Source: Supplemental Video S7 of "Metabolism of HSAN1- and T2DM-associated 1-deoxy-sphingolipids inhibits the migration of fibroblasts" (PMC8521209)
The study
The authors add sphingoid long-chain bases, either canonical (sphinganine, sphingosine) or 1-deoxy forms (1-deoxy-sphinganine, 1-deoxy-sphingosine), to cultured NIH-3T3 mouse fibroblasts and film a scratch assay, a simplified model of wound healing.

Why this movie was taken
It is one of a set of time-lapse movies comparing cells under different lipid treatments. A confluent layer was treated with Mitomycin C for 2 h to prevent proliferation, scratched down the middle with a pipette tip, rinsed, and given medium with the treatment. The view shows the cell-free gap with the cell layer on both sides. Single panel, label-free phase contrast in greyscale, 6.4× magnification; no scale bar or clock is printed. Images were taken every 30 min for 48 h, which fits the 96 frames. The treatment is not labelled: the text cites Videos S1 to S6 but not S7, and this may be the one cited as S6, possibly a canonical base; identity and dose are uncertain.

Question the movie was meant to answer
How do the shape, internal appearance and position of the cells bordering the gap change over time under this treatment, if at all?

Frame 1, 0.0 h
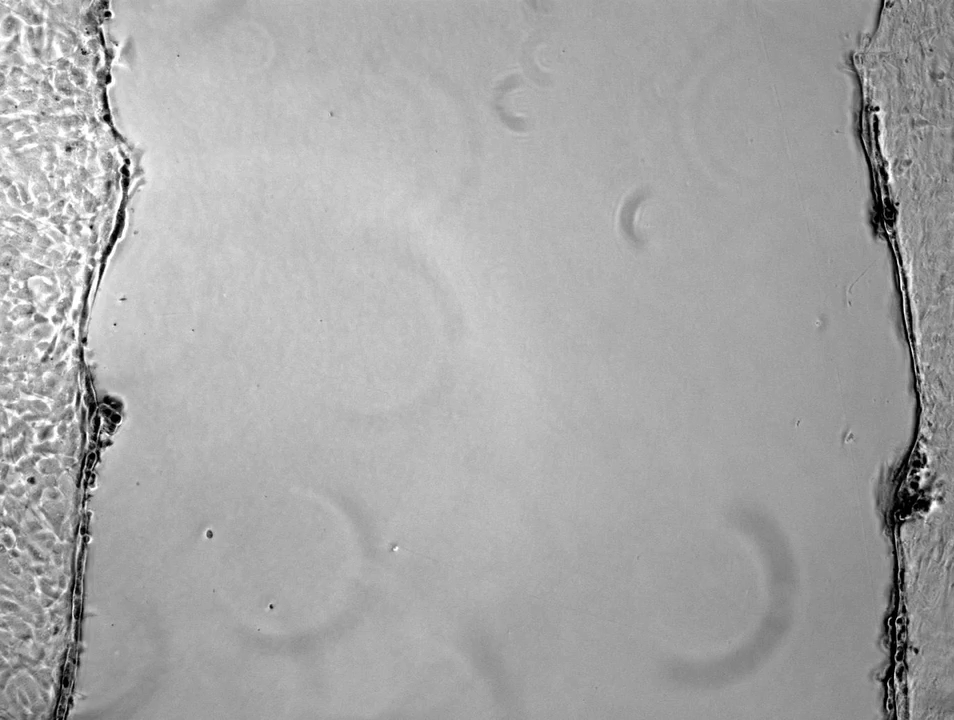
Two sheets of NIH-3T3 fibroblasts face each other across a freshly scraped gap, and the question is whether they can crawl into it. Fibroblasts at a free edge normally lose contact restraint on that side, polarise, push out actin-driven lamellipodia, anchor them with integrin adhesions and pull the cell body forward with myosin. Mitomycin C crosslinks DNA and blocks division, so any filling should come mainly from migration and spreading.

The added lipid probes that machinery. Canonical long-chain bases can be acylated to ceramides or phosphorylated, and the phosphates can be degraded or signal to motility; 1-deoxy bases lack the C1 hydroxyl needed for phosphorylation and tend to persist. Which base these cells received is uncertain, so their behaviour has to be read without presuming it.

At this moment the sheets look injured but not yet migrating. Behind the left margin the cells are tightly packed with bright phase borders, while both margins form thick, dark ridges with clumps, probably cells and matrix that the tip tore and folded back. The gap holds no spread cells. Short, thin projections at the upper left margin could be early protrusions or torn remnants; only later frames can tell.

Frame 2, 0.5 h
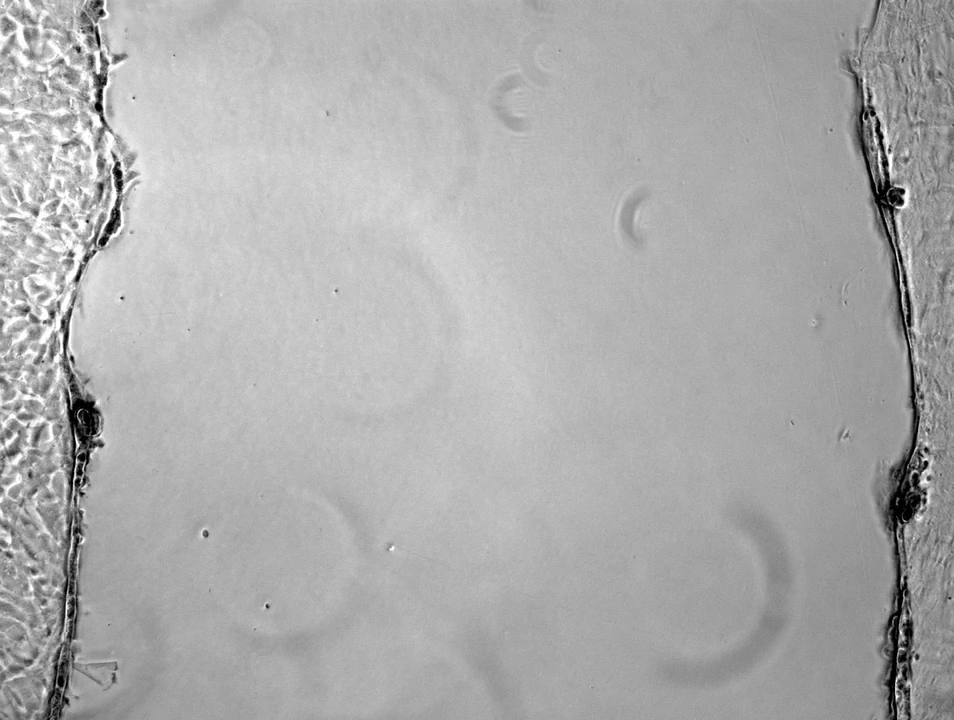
Both sheets are pulling back from the wound rather than entering it. The left margin has withdrawn most beside the large clump and in the stretch above it, leaving a smooth concave edge between more protruding points. Measured against particles stuck in the gap, the right margin also retreats along its whole length, roughly half as far; a small sideways shift of the field hides this. This is probably elastic and myosin-driven recoil: the scratch cut each sheet's mechanical connections, and cells inside still pull on an edge with uneven anchorage. The clump has drawn in against the left margin, and one on the upper right has become more compact, consistent with torn, poorly attached material contracting.

The short projections at the upper left kept their tips nearly fixed beside the dark ridge, so they look more like adherent remnants or retraction fibres than advancing lamellipodia. A thin angular flap near the lower left edge is new, but could be a protrusion or unfolded torn material. Half an hour is too soon to attribute the recoil to the added lipid.

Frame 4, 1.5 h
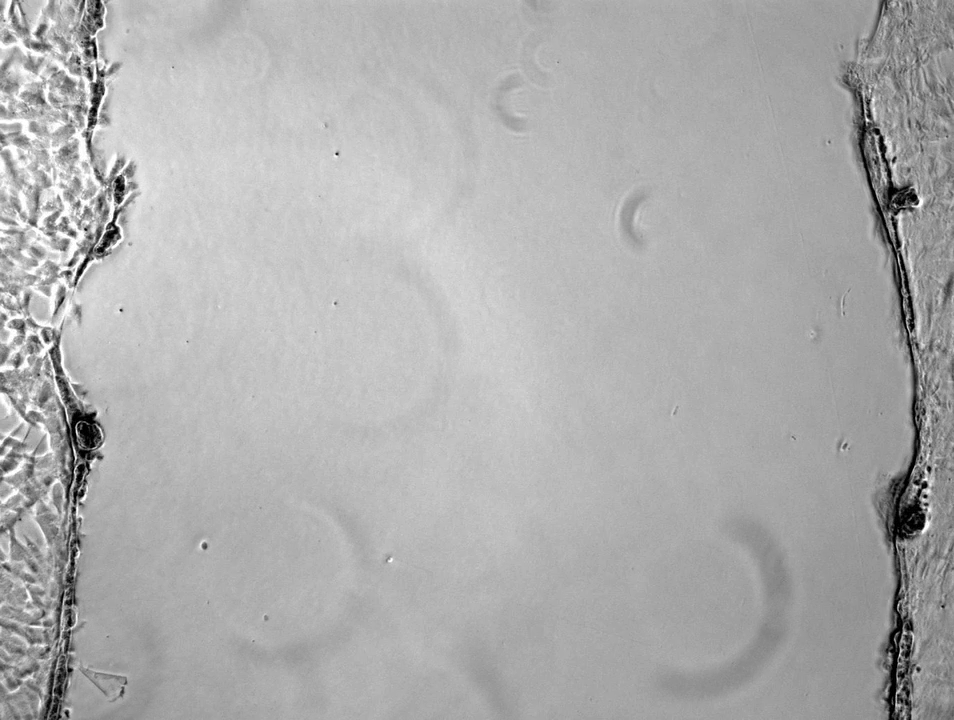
The left sheet is now coming apart internally as well as recoiling. Clear spaces have opened between cells behind the concave margin and deeper in the layer, first faintly at 1.0 h and wider by 1.5 h, and many cells look narrower, with brighter borders around them. Phase halos brighten as cells thicken or separate, so the fibroblasts are probably contracting and losing contacts or adhesion to the dish. The margin between the clump and the fringed point above has drawn back into a sharper notch, leaving a small tag in the gap, as expected if inward tension is pulling against a few persistent anchors.

Simple recoil from the scratch should fade, so continued retraction with new holes suggests sustained contraction or weakening adhesion. The added lipid could contribute, but so could scrape damage: the right sheet stays largely continuous in the same medium. No cell has moved out into the gap. The angular flap shifts without spreading, which favours torn material over a protrusion.

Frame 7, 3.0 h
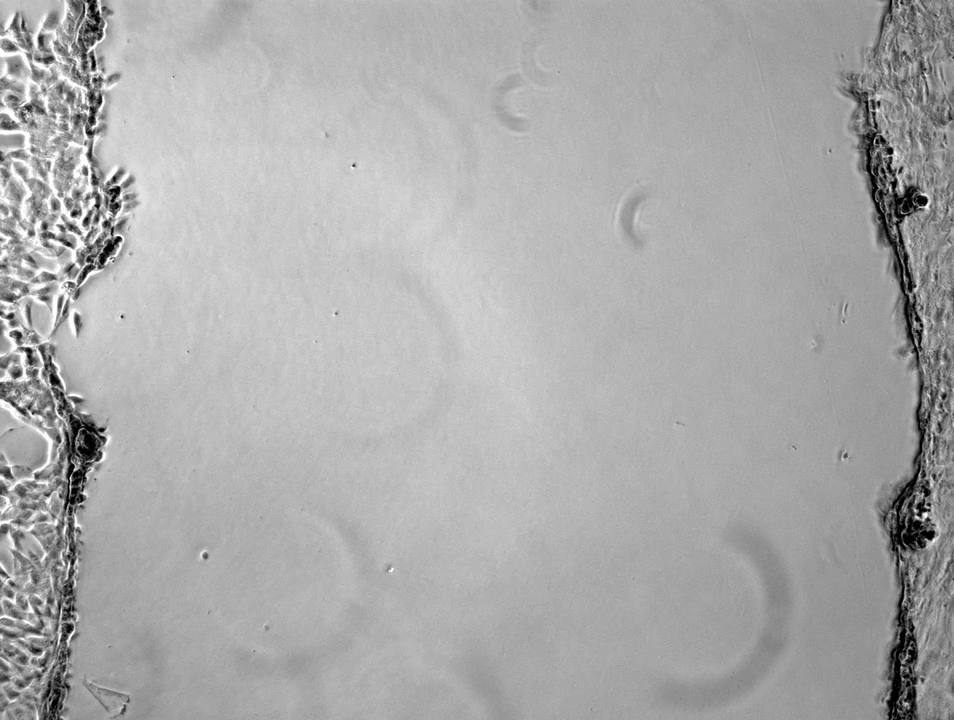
The left sheet finishes its worst tear early, then individual fibroblasts begin to appear at its edge. Behind the large clump, thin strands still bridged the opening at 1.5 h; by 2.0 h they are gone and the hole has a smooth, bright, rounded rim that then changes little. This fits cell-cell or matrix tethers snapping and contractile tension pulling the rim smooth until remaining adhesions balance it.

At the notch, the small tag separates progressively into a spindle-shaped cell, nearly free of the sheet by 3.0 h. It is the first recognisable single cell at the gap, so the tag was probably living cell rather than passive debris, though it has been left there by retraction as much as by crawling. Around the fringed point, cells become narrower and more distinct, and the fringe now looks partly like stubby cell ends, weakening the retraction-fibre reading. Short projections also appear beside the clump and on the right margin, whose ridge loosens. These could be early protrusions, but neither front has advanced appreciably.

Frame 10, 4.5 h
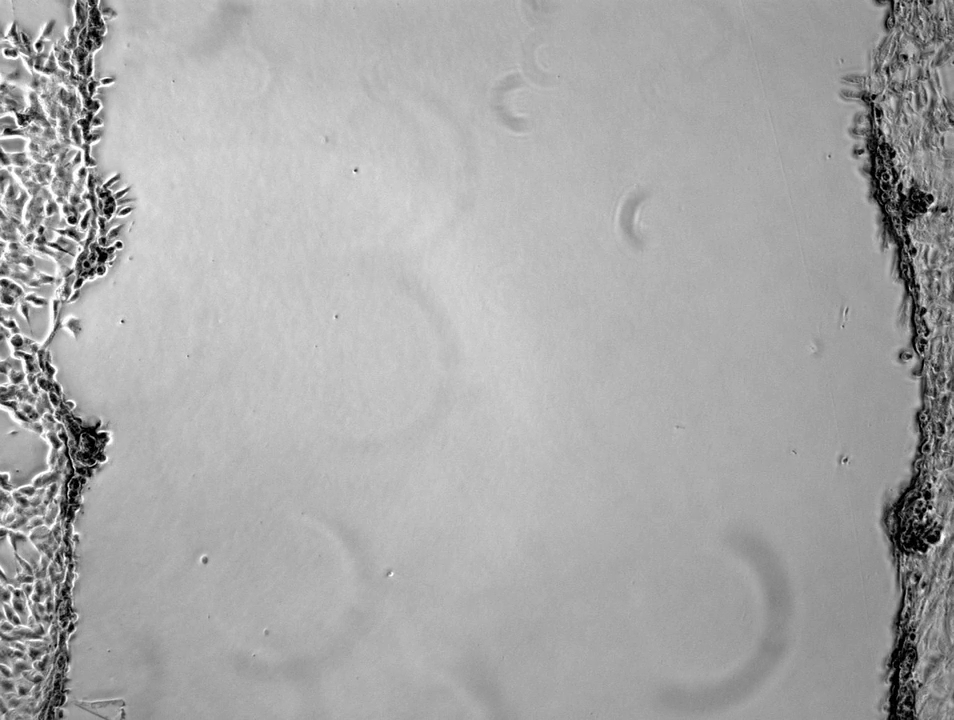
The wound-edge fibroblasts are changing from a compacted ridge into individual cells, but this has not yet become forward migration. Along both margins the dark ridge resolves into rounded and stubby profiles, and the fringe now reads as separate finger-like cell ends fanning outward. Their tips hardly advance, so the cells are probably loosening from their neighbours and reorganising adhesions and actin before any sustained crawling.

The isolated cell at the notch spreads from a spindle by 3.5 h into a ragged fan while staying nearly in place. This shows it is alive and can attach and protrude, but not yet polarise for travel. Behind it, narrow cells remain stretched across the widened opening, evidence that tension persists. The large hole's smooth rim turns scalloped by 4.5 h, as though individual cells are replacing the taut edge.

The upper right sheet now also separates into parallel, narrow cells with clear spaces, so loosening is no longer confined to the left. That makes a shared cause, such as the medium or general wound response, more plausible, without identifying the lipid.

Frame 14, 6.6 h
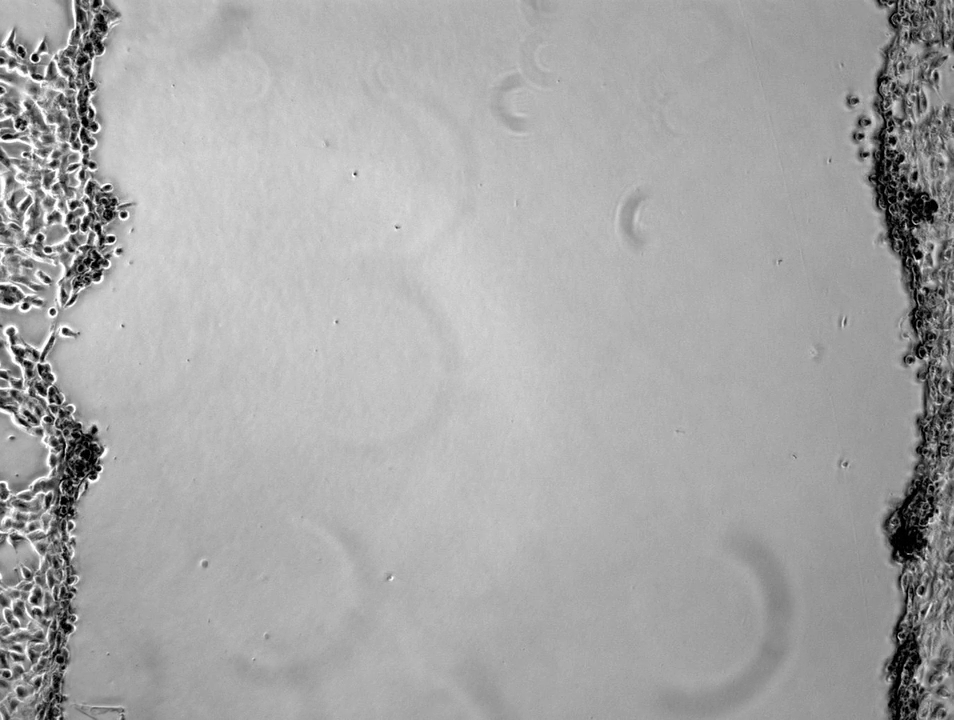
The fibroblasts at both edges are now rounding up and losing their grip instead of starting to migrate, which argues against my 4.5 h reading of loosening as a prelude to crawling. On the upper right, the finger-like cells shorten into rounded bodies by 5.6 h, still joined to the ridge by thin stalks. By 6.6 h the stalks are gone and several round cells sit just outside the margin. Their outer ends barely advanced, so they were left behind by breaking contacts. The ridge itself fills with rounded profiles.

On the left, most of the fringe's fingers retract into beads, the isolated notch cell collapses from a fan to a compact body with a short tail, and the clear space at the top roughly doubles in visible area. Mitosis is unlikely after Mitomycin C, so adhesion loss with actin collapse or contraction is more probable. In other cells free sphingosine is generally growth-inhibitory and cytotoxic, yet a low, non-toxic dose strengthened stress fibres and adhesions in ovarian cells (PMC4030958), so a lipid effect would depend on dose and identity. With both sheets affected, a treatment effect is plausible, but death is not yet demonstrated.

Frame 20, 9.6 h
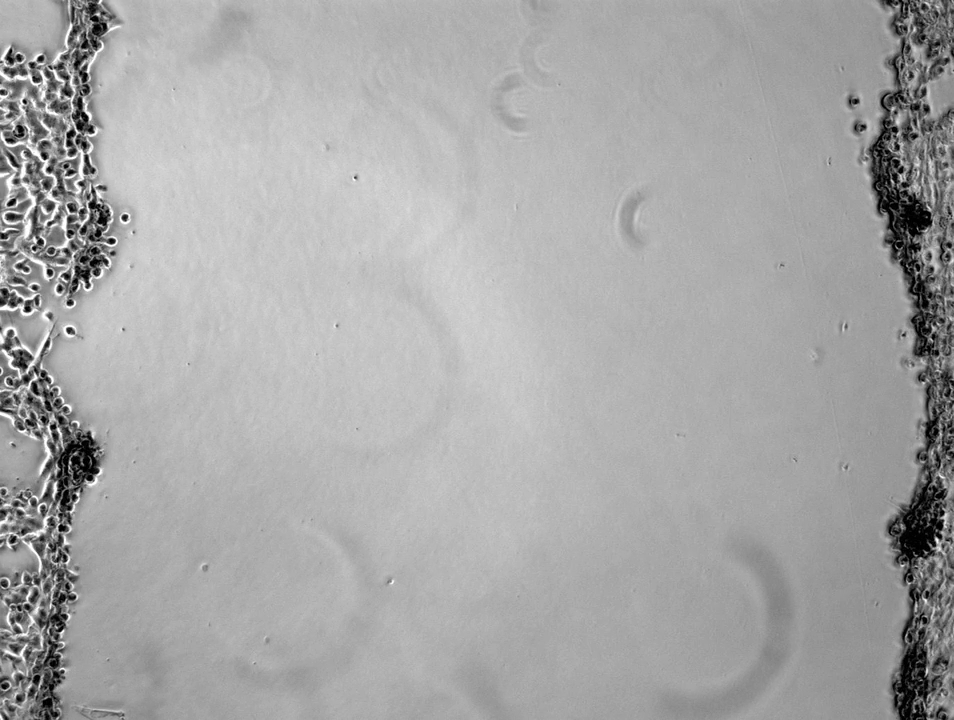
The fibroblasts' loss of spread shape is now moving from the wound edge into the left sheet. At 6.6 h many interior cells were still angular or spindle-shaped. Over three hours they progressively shorten into compact round bodies, including the pointed cells bordering the upper opening. At the notch, the strand joining the two parts of the sheet thins and snaps between about 7.6 and 8.6 h; its upper end beads up, while the lower cell stays anchored and is lengthening again by 9.6 h. The isolated notch cell rounds further but keeps a thin tail, and a cell at the fringe separates as a bead. Cells are probably releasing adhesions as their actin scaffold contracts or collapses.

Because this reaches cells away from the cut, scrape damage alone becomes a weaker explanation. In a companion film of this set (S5) a sheet likewise opens holes and rounds up in these hours, while in another (S1) cells stay spread and advance, which favours an effect of the medium, although the treatments are not labelled.

The right sheet lags: cells behind its ridge remain elongated, but a clear space opens near the top. Some rounded cells outside this margin shrink, fade or disappear, consistent with detachment or breakdown, so death is likelier but still unproven. Neither front has advanced.

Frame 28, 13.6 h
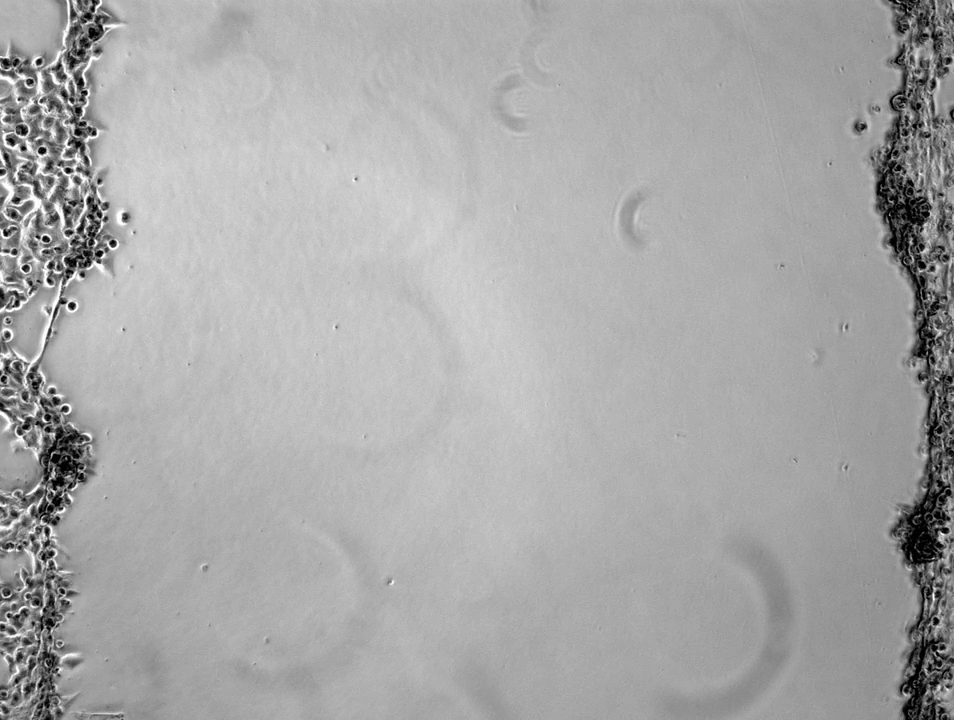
The left sheet is beginning to recover: many fibroblasts are regaining grip and spreading, so steady toxic collapse is now too strong a reading. Flattened, angular cells reconnect much of the upper interior, with round cells scattered among them. The opening behind the clump and a smaller one below it each shrink by about a third, while the one at the top stays wide. Rounding was therefore at least partly reversible across the population, as if actin and adhesions were being rebuilt. Clearance of a metabolisable long-chain base could explain this, as could delayed recovery from scraping; the movie cannot separate them.

At the notch, the lower cell lengthens until it reaches the fringe by 11.1 h and then holds as a straight, taut bridge. The isolated round cell loses its last tail at about the same time and by 12.1 h lies against the bridge, probably carried there after losing anchorage rather than by crawling. A small pointed protrusion shows at the lower left margin by 10.6 h, and between about 11 and 13 h broader points appear and persist at the fringe and along that margin, as the clump loosens into distinct cells. These are probably early lamellipodia, but the front has not advanced appreciably. The right ridge becomes slimmer and smoother and draws back slightly, with fewer round cells outside it and little comparable protrusion.

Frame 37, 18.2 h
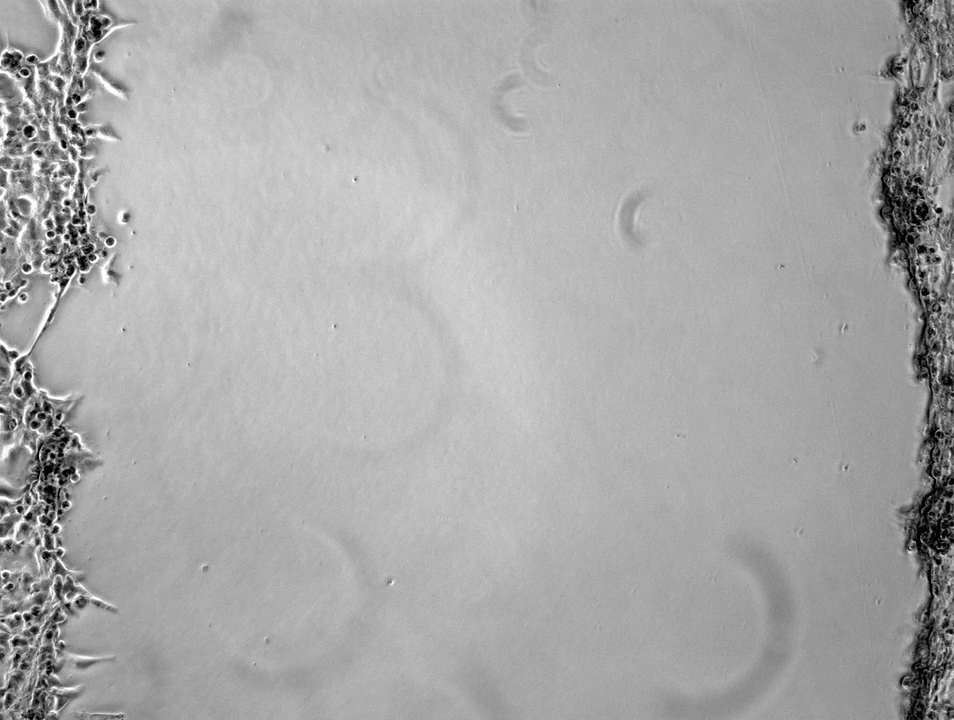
The left sheet has moved from recovering its grip to reaching into the wound, which strengthens the 13.6 h reading of early protrusions. From about 15 h, edge fibroblasts at several separate points push out pointed or fan-shaped extensions that persist and lengthen. This is probably actin-driven protrusion held by new adhesions. At the fringe, one widens into a ragged fan joined to the sheet only narrowly. The cell bodies behind have barely advanced, so protrusion is ahead of the traction needed for travel.

Spreading also repairs the sheet from within: cells flatten across the opening behind the clump and close most of it, while the clump disperses into distinct cells. The taut bridge persists and its lower anchor shifts slightly inward, so tension still pulls away from the gap.

The right edge follows a few hours behind. Its upper ridge shows a faint, feathery fringe from about 16 h, its lower clump begins loosening, and by 18.2 h a cell at the upper margin sends a pointed extension and a long, thin process into the gap. The dense ridge itself is still at its farthest back. This uneven recovery under one medium suggests that local scrape damage or sheet tension also matters.

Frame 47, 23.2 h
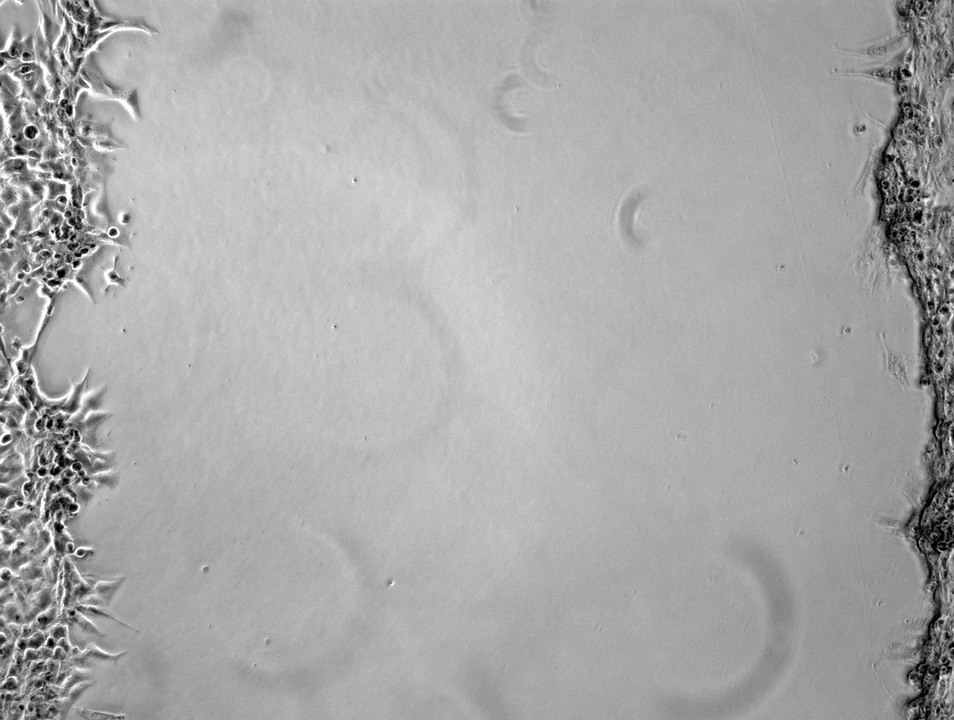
The wound response now involves both sheets: the right-hand fibroblasts build on their first process. From 18.2 h the long, thin process at the upper right margin lengthens and others join it. Farther down, a flat, granular cell emerges from beneath the ridge at about 19 h and by 20.7 h lies fully clear of it as a pointed triangle, the first well-spread cell to stand apart in the gap. It then stays near the ridge, so it has spread out but does not keep travelling. Low phase contrast in these cells suggests thin, well-adhered lamellae. The right side's lag therefore looks more like delay than permanent failure.

On the left, more edge cells are recruited. Below the notch, a few spikes become a row of pointed protrusions, especially after 20.7 h, and the clump keeps loosening as its cells spread. Smooth concave arcs between the tips suggest contractile edges pulled taut between adhesions. The bridge shortens but holds.

The ragged fan at the fringe contracts into a small star-shaped cell rather than travelling, so not every protrusion becomes productive. Leading tips gain ground, but most cell bodies barely follow, leaving the gap essentially open.

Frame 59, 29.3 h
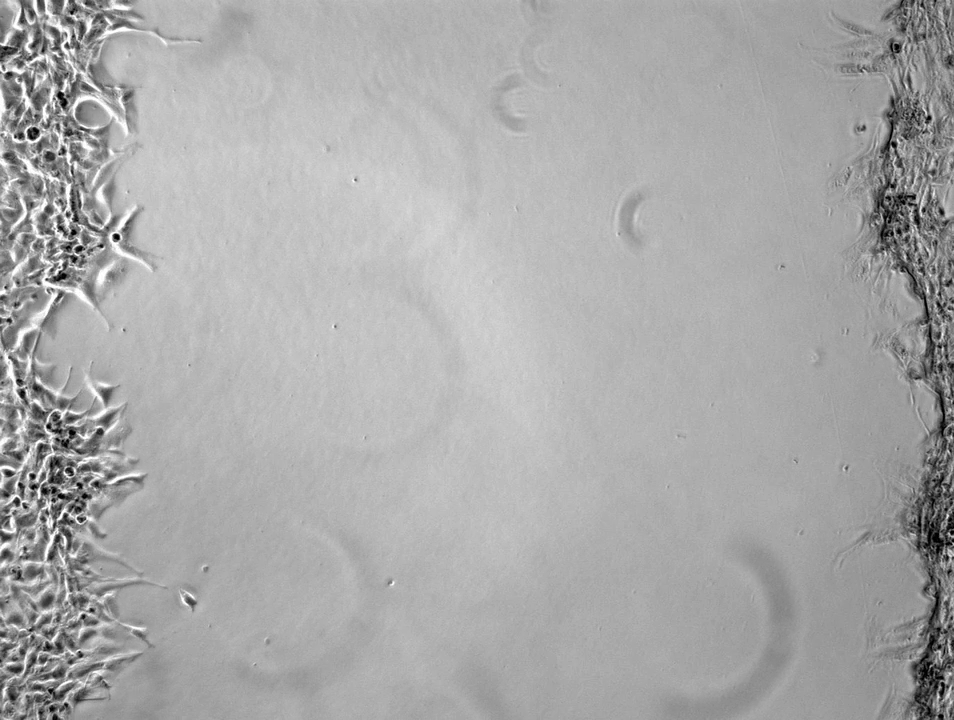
The left sheet now produces its first clear traveller. A compact, rounded cell leaves the lower margin around 24 h and moves steadily outward, slowing near the end, while nearby particles stay put. Active migration therefore fits better than drift, and rounding here evidently did not mean death.

Most other edge cells extend while remaining connected to the sheet. Their tips lengthen, the notch's smooth rim breaks into spikes from about 26 h, and one upper process curls back onto its neighbours, enclosing a small space. Probably new adhesions hold at the front, but cell-cell contacts and rear attachments still restrain the bodies. The star-shaped cell at the fringe spreads again by 29.3 h, so its earlier contraction was a pause rather than a failure.

Cells fill in behind the bridge, and the right ridge loosens into elongated cells with more thin lamellae ahead of it. Recovery is thus now bilateral, yet net advance remains small against the gap.

